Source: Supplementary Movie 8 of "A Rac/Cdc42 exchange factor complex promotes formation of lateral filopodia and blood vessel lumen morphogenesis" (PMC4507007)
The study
The authors grow human umbilical vein endothelial cells (HUVEC) on a confluent layer of human dermal fibroblasts, where they form vessel-like tubules. They deplete individual GTPases or their exchange factors by RNA interference and test what each does in tubule formation.

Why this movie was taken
It is the Rac1 knockdown condition; a separate movie of HUVEC carrying an empty EGFP lentivirus (Supplementary Movie 7) is its control. Here the HUVEC carry a lentiviral shRNA against Rac1 and express EGFP (green), which marks the endothelial cells and their tubules; the fibroblasts are unlabelled. Single panel, time-lapse microscopy, said to be filmed as in another movie that starts 5 days after seeding. One frame per hour for about 28 h; the printed clock runs from 00:00:00 to 28:00:28, apparently h:min:s. No scale bar is given.

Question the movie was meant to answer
How do tubules made by Rac1-depleted endothelial cells behave over about a day, in their shape, protrusions and remodelling?

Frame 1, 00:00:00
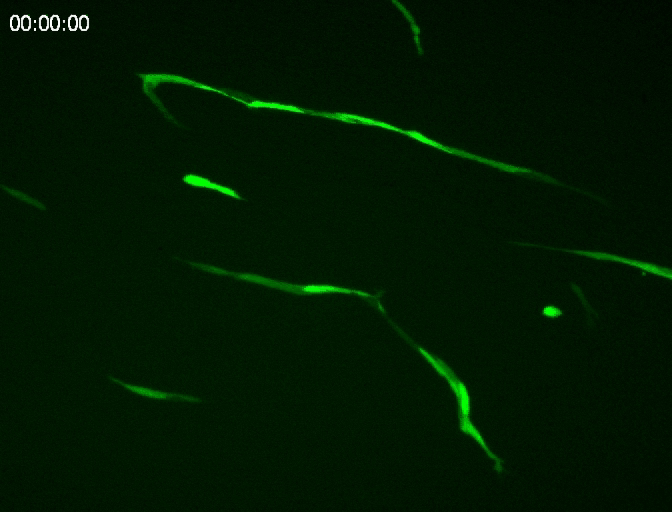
Endothelial cells in this co-culture join end to end into tubules on a layer of dermal fibroblasts, unseen here, which in such assays supply matrix and growth factors. Normally, cells at tubule tips and flanks push out lamellipodia and filopodia, migrate, sprout branches and fuse with neighbours, while VE-cadherin junctions hold the cords together and lumens may open. Rac1, when GTP-loaded, drives branched actin assembly through WAVE and Arp2/3, and also supports adhesion and junctions. Its depletion therefore tests whether tubules can still protrude, branch and remodel.

At the start, about five days after seeding, the endothelial cells have already aligned into long, thin cords, so Rac1 depletion has not abolished elongation or assembly, although residual Rac1 is possible. EGFP differs in level along each cord, probably because separate cells carry different amounts of reporter, and the two halves of the central cord are joined only by a slender bridge. Branching is sparse: one cord turns back sharply at its end, and a small fork sits at the central bend. No broad lamellipodia are evident. Several spindle-shaped cells lie alone, and one compact, rounded cell may be detached or dying. In the empty-vector control movie at its own start, many cells have broad bodies with several pointed processes, so these spindly, sparsely branched outlines go with the knockdown; one field of each, with more cells and brighter EGFP in the control, cannot prove the cause.

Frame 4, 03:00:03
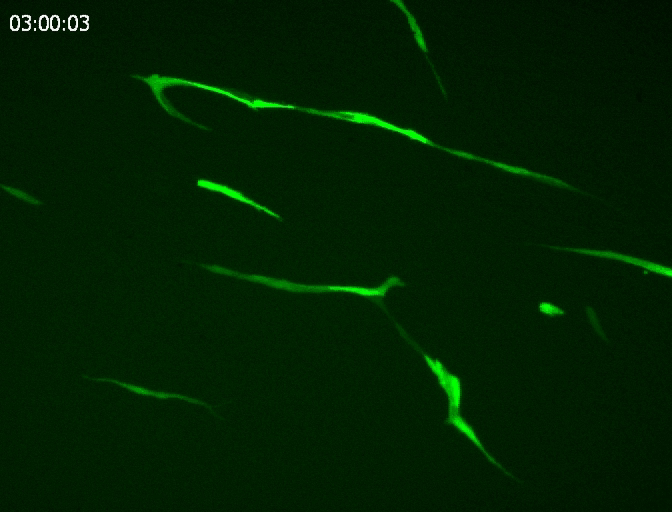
Rac1-depleted endothelial cells are still motile and protrusive. At the central bend, the small fork grows into a sprout: its tip first spreads into a small ruffled pad, then lengthens and hooks over. The brightest stretch of the cord shifts toward the bend at the same time, so a strongly labelled cell is probably migrating along the cord into the new branch. The slender bridge holds, while the cell mass beyond it bunches up, perhaps through actomyosin contraction, even as its far end draws out into a taper.

The cord at the upper edge extends a thin process, which carries a small splayed tip until about two hours. The bright solitary cell lengthens, its front advancing more than its rear, and another stretches at both ends. Tips are therefore narrow but not inert; residual Rac1, or Cdc42- and formin-driven actin with microtubule support, could sustain this. The compact cell has gained a pointed end, which weakens my suggestion that it was dying.

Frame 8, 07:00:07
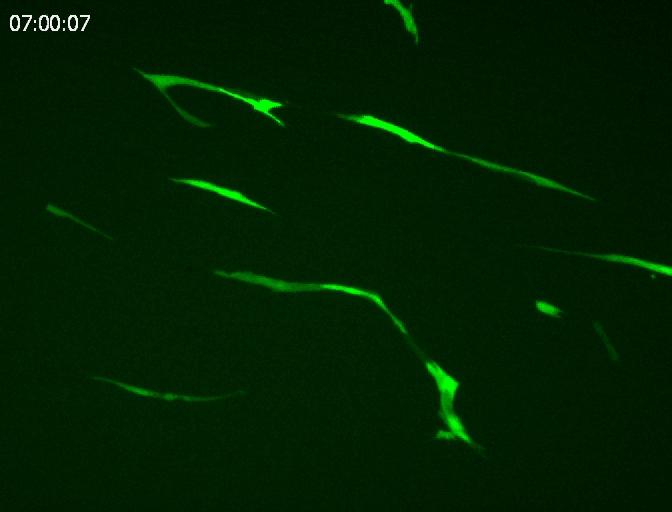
The Rac1-depleted cells now stretch one connection almost to nothing and withdraw processes, yet still migrate. In the long upper cord, the link between two strongly labelled cells thins to a beaded strand, and by seven hours only a trace just above background spans the gap. The left-hand cell then ends in two prongs, so it still protrudes at the break. Pulling by the two cells on a junction weakened by low Rac1 is plausible, but ordinary remodelling could look the same: in the empty-vector control movie, a cord link also opens for several hours and later closes.

At the central bend, the sprout shrinks over several hours and disappears, while the bright cell extends into the slender bridge and thickens it. This corrects my earlier reading: the cell did not commit to the new branch, but took the existing path.

The upper-edge process retracts abruptly between five and six hours, and the lower cell mass pulls in its tail while extending a short side protrusion. The bright solitary cell reverses, its front stalling after four hours as a new process grows from its former rear. A dim solitary cell migrates behind a thin leading process. Stabilising protrusions may be harder than starting them.

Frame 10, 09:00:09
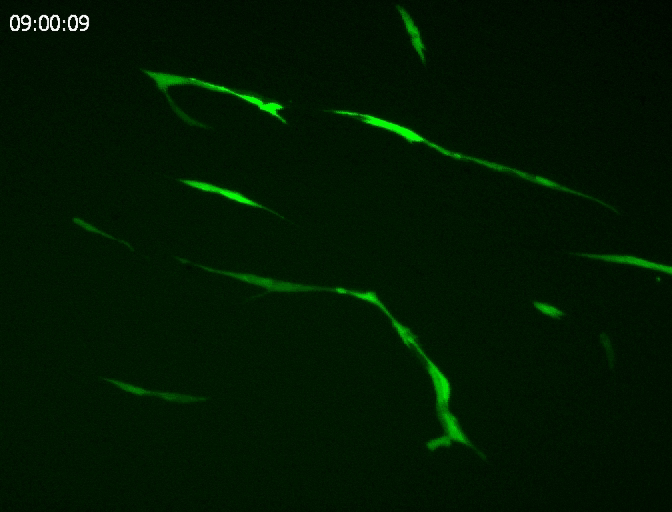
The Rac1-depleted cells now rebuild a connection, so remodelling is not only loss. In the central cord, the bright cell keeps travelling through the bend: its front opens into a small forked tip at eight hours and moves on down the bridge while its rear follows. The cell mass below sends a thin process up to meet it, and by nine hours the bridge is a continuous, more strongly labelled strand. The mass loses its angular shoulder, perhaps as it is pulled taut. EGFP cannot show whether VE-cadherin junctions have formed.

At the cord's other end, the dim cell extends a long, fine tip toward the approaching solitary cell, leaving a narrow gap, and puts out a side process. The lower mass's side protrusion also lengthens and persists, which weakens my suggestion that protrusions are hard to stabilise. Elsewhere, two tapered ends withdraw. In the upper cord, a trace of cell material still spans the break at eight hours and is no longer clear at nine, while the right-hand cell's tapered end reaches back across part of the gap. So a thin tether, rather than empty space, kept the two cells in line for at least an hour.

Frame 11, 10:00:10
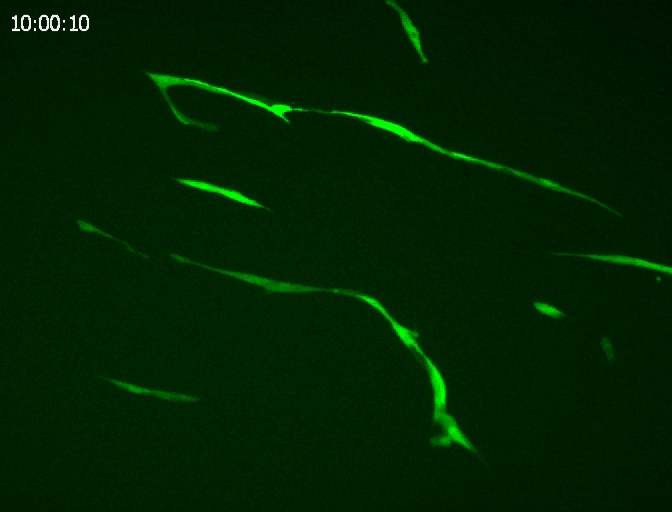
The Rac1-depleted cells now bridge the break in the upper cord, which had held no more than a trace of material since seven hours. A fine strand spans the gap within one hour. It is brightest next to the left-hand cell's upper prong, while the right-hand tip has hardly moved in that hour, so the left-hand cell probably crossed most of the remaining distance. Low Rac1 therefore does not prevent a thin process from reaching a neighbour. Because a faint tether was still visible at eight hours, the process may have followed or refilled that tether, although a matrix track is also possible. Contact alone does not show that a junction has formed.

In the central cord, the bright cell draws its rear out of the bend as its body moves down the bridge, leaving only a faint link to the dim cell behind. That dim cell loses its side process, and the lower mass's side protrusion dims and folds back, so lateral protrusions again look short-lived. The bright solitary cell retracts its trailing taper, whereas the dim solitary cell's fine tip stays close to the cord's own tip across a narrow gap.

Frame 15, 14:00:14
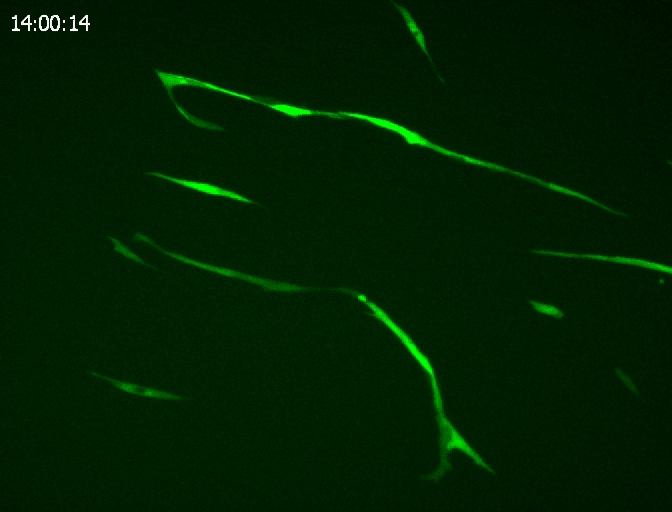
The Rac1-depleted cells now consolidate one connection and sustain a side branch. In the upper cord, the strand across the former break thickens mainly after eleven hours, and the left-hand cell loses its lower prong and becomes streamlined along the cord. The link is bearing up, although EGFP cannot show a junction.

The lower mass's side protrusion does not disappear but grows into a long arm with a splayed foot, making a Y-shaped fork. This corrects my view that lateral protrusions are consistently short-lived. The small spur on the central cord is lost by fourteen hours. Above it, the bright cell's rear leaves only a dim link, while the lower bright stretch shifts back toward it, probably by cells sliding or overlapping.

At the cord's other end, the solitary cell shortens its fine tip and brings its rear forward. The cord's tip forks, then bends and slides alongside it, with a narrow dark gap still between them, so coming close has not yet led to joining. The upper-edge cell regrows a thin process.

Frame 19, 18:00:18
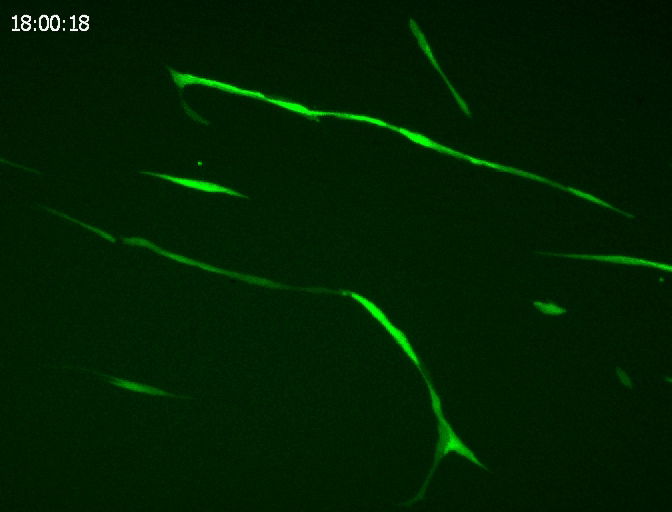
The Rac1-depleted cells keep their main connections while individual cells migrate and reverse. In the central cord, the bright cell moves back up to the bend and abuts the dim cell, so its earlier withdrawal was not a committed departure. The stretch between it and the lower mass thins without visibly breaking, suggesting that cells shuttle along a persistent strand. The fork's side arm loses its splayed foot as it lengthens and narrows, which shows that it can be sustained for hours.

At the cord's other end, the solitary cell grows a long process away from the cord from fifteen hours, then draws its body after it, leaving a small gap by eighteen. Repolarisation on contact is possible, but overlap is not proof of contact.

The upper cord's repaired link becomes more uniform, while its turned-back branch shortens and fades. The upper-edge cell follows its regrown process into the field, so thin protrusions can still lead migration.

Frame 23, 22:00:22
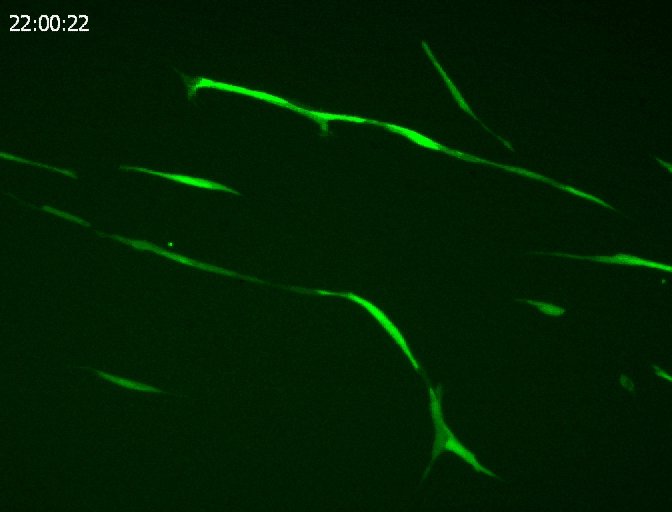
The Rac1-depleted cells are now trimming side branches and shortening a tubule while single cells keep migrating. In the upper cord, both ends draw inward, and the turned-back branch retracts until only a short, frayed end remains at the tip. Contraction without matching protrusion could explain this, though cells may simply be sliding together. The link repaired earlier stays thick, but beyond it the long bright stretch separates into two: a thin, dim point opens at twenty to twenty-one hours and partly refills by twenty-two. Mid-cord, a small spur lengthens, collapses to a knob by twenty hours, then regrows with a slightly splayed foot, so lateral protrusion is repeatedly restarted.

The lower fork's long side arm dims and shortens as its other arm extends, so it was durable for hours but not permanent. Above it, the strand to the bright cell dims to about a third of its earlier signal from twenty-one hours yet stays continuous, and the bright cell pushes a thin process past the bend along the dim cell. That link is thinning, not broken.

The upper-edge cell advances toward the cord behind a fine process, and the compact cell grows a taper. The central cord's tip follows the departing solitary cell without joining it.

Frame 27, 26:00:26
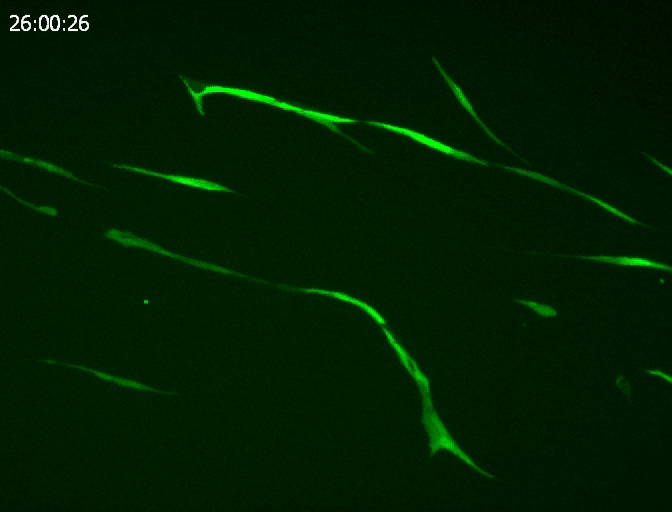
The Rac1-depleted cells now restore one link while another weakens. In the central cord, the lower mass loses its fork's side arm by twenty-three hours, and the dimmed strand above it refills with strongly labelled cell body, probably by cells sliding over each other. A narrow constriction and dark slits remain along it; these could be gaps between overlapping cells, and EGFP alone cannot identify a lumen.

In the upper cord, the spur grows steadily into a long, thin branch without a broad lamellipodium. The cord's end opens into two prongs, with a small, thinly labelled triangular sheet between the upper prong and the cord; it may be a little lamella, so sheet-like protrusion is reduced rather than absent. Meanwhile its right-hand cells shift away, and a dim neck forms by twenty-six hours. This neck lies beyond the earlier break, at the thin point seen at twenty-one hours, so cells are probably being pulled apart at a different place while the repaired stretch holds.

The departing solitary cell draws in its rear, and the central cord's tip turns blunt and stops following, widening the gap. The upper-edge cell's fine tip reaches the edge of the upper cord at about twenty-four hours, without evident fusion.

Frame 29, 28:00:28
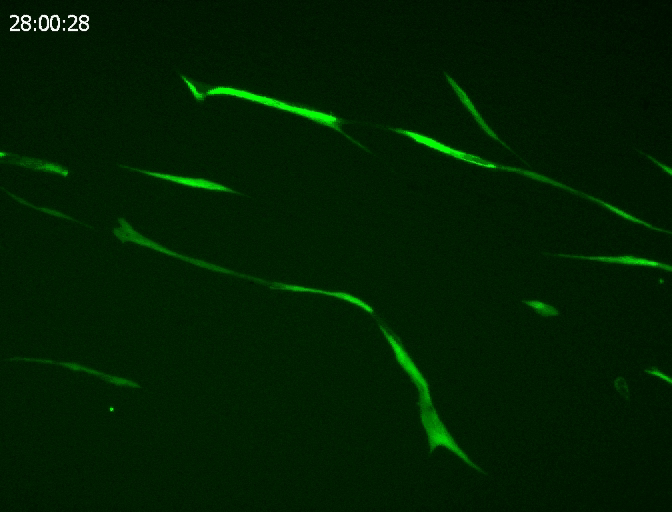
The Rac1-depleted cells slide apart along both cords, stretching two links into faint strands. In the upper cord, the new neck beyond the repaired stretch lengthens as the left cell's end turns blunt and its right-hand neighbour shifts away. In the central cord, the bright cell advances over the dim cell and draws its rear from the bend, thinning the link below. Both strands remain detectable, so neither has clearly broken. The dark slits in the lower stretch largely disappear, which favours transient gaps between cells over a stable lumen.

Protrusions stay mostly narrow: the upper cord's side branch persists but stops growing, and its end loses one prong while keeping its small thin sheet. The central cord's blunt tip splays, and the solitary cell that had been leaving now sends a fine process back toward it, again without joining. The lower solitary cell migrates behind a long process, while the upper-edge cell pulls in its rear without evident fusion.

Over the day, cells targeted for Rac1 migrated, grew thin branches and reconnected, yet the network gained little lasting complexity. In the empty-vector control over the same hours, broad cells with many processes join into a lasting branched loop, which fits a Rac1 requirement, though one field of each is weak proof.

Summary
Endothelial cells build tubules by joining end to end on fibroblasts. They remodel them by extending actin-driven protrusions, migrating along one another, and making or losing contacts. Rac1 normally promotes branched actin and supports adhesion and junctions. With Rac1 targeted, thin cords were already present at 0 h, and their cells remained active for 28 h.

In the upper cord, a link thinned to a trace by 7 h, was bridged by a fine strand at 10 h, and thickened by 14 h. That stretch then held, but a new thin point opened beyond it at about 21 h and was drawn into a faint neck by 28 h. The turned-back branch retracted by about 22 h, while a mid-cord spur became a thin branch by 26 h. In the central cord, an early sprout disappeared by 7 h, and a strongly labelled cell moved down the bridge, returned toward the bend by 18 h, and later advanced beyond it. The lower side arm grew by 14 h, then was lost by 23 h. Solitary cells migrated and reversed, and none visibly joined a cord.

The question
Rac1-depleted tubules stay long, thin and sparsely branched. Their protrusions are mostly narrow, with small splayed tips (14 and 22 h), a small thin sheet at one cord end (22 to 28 h) and a splayed cord tip (28 h), but no broad lamellipodia. Remodelling continues: links thin, reform and thin again elsewhere, side branches come and go, and cells move along cords.

In the control (Movie 7), cells are broader and many-pronged, branch points per length of cord are about three to five times as frequent, and a cord joins a neighbour and later a branched loop that lasts to 28 h. The control also opens and recloses a link, so link breakage alone is not a Rac1 effect. The contrast supports a Rac1 role in broad and lateral protrusion. It rests on one field each, and the control has more cells and brighter EGFP, so replicates and knockdown measurements are needed. In other HUVEC work, a Rac inhibitor blocked junctional lamellipodia while filopodia still formed (PMC5738342), which fits the narrow protrusions here. Residual Rac1 could also sustain activity, and EGFP does not show junctions or lumens.

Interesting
First, the upper cord's link reformed along nearly its original line (7 to 14 h), and a faint tether was still visible at 7 and 8 h. Cells may refill the tether or follow a matrix track. I am confident of the reconnection but not the mechanism. A membrane reporter with collagen IV and VE-cadherin imaging could separate these.

Second, a strongly labelled cell reversed direction within the central cord (7, 14, 18 and 28 h), and a bright solitary cell reversed after about 5 h. This could be normal cell shuffling or unstable polarity after Rac1 loss. I am fairly confident of the movements, less so that the cord signal is a single cell. Mosaic nuclear labels, tracking in control cells and RNAi-resistant Rac1 rescue would test it.

Third, solitary cells and much of the cords share a similar long axis, and a solitary cell overlapped the central cord's tip at 15 to 17 h, left without visible fusion, then reached back toward it by 28 h. Fibroblasts or matrix may guide alignment, while joining needs further signals. The alignment is clear; its cause is a guess. Labelling fibroblasts and fibronectin, and imaging VE-cadherin at encounters, would help.

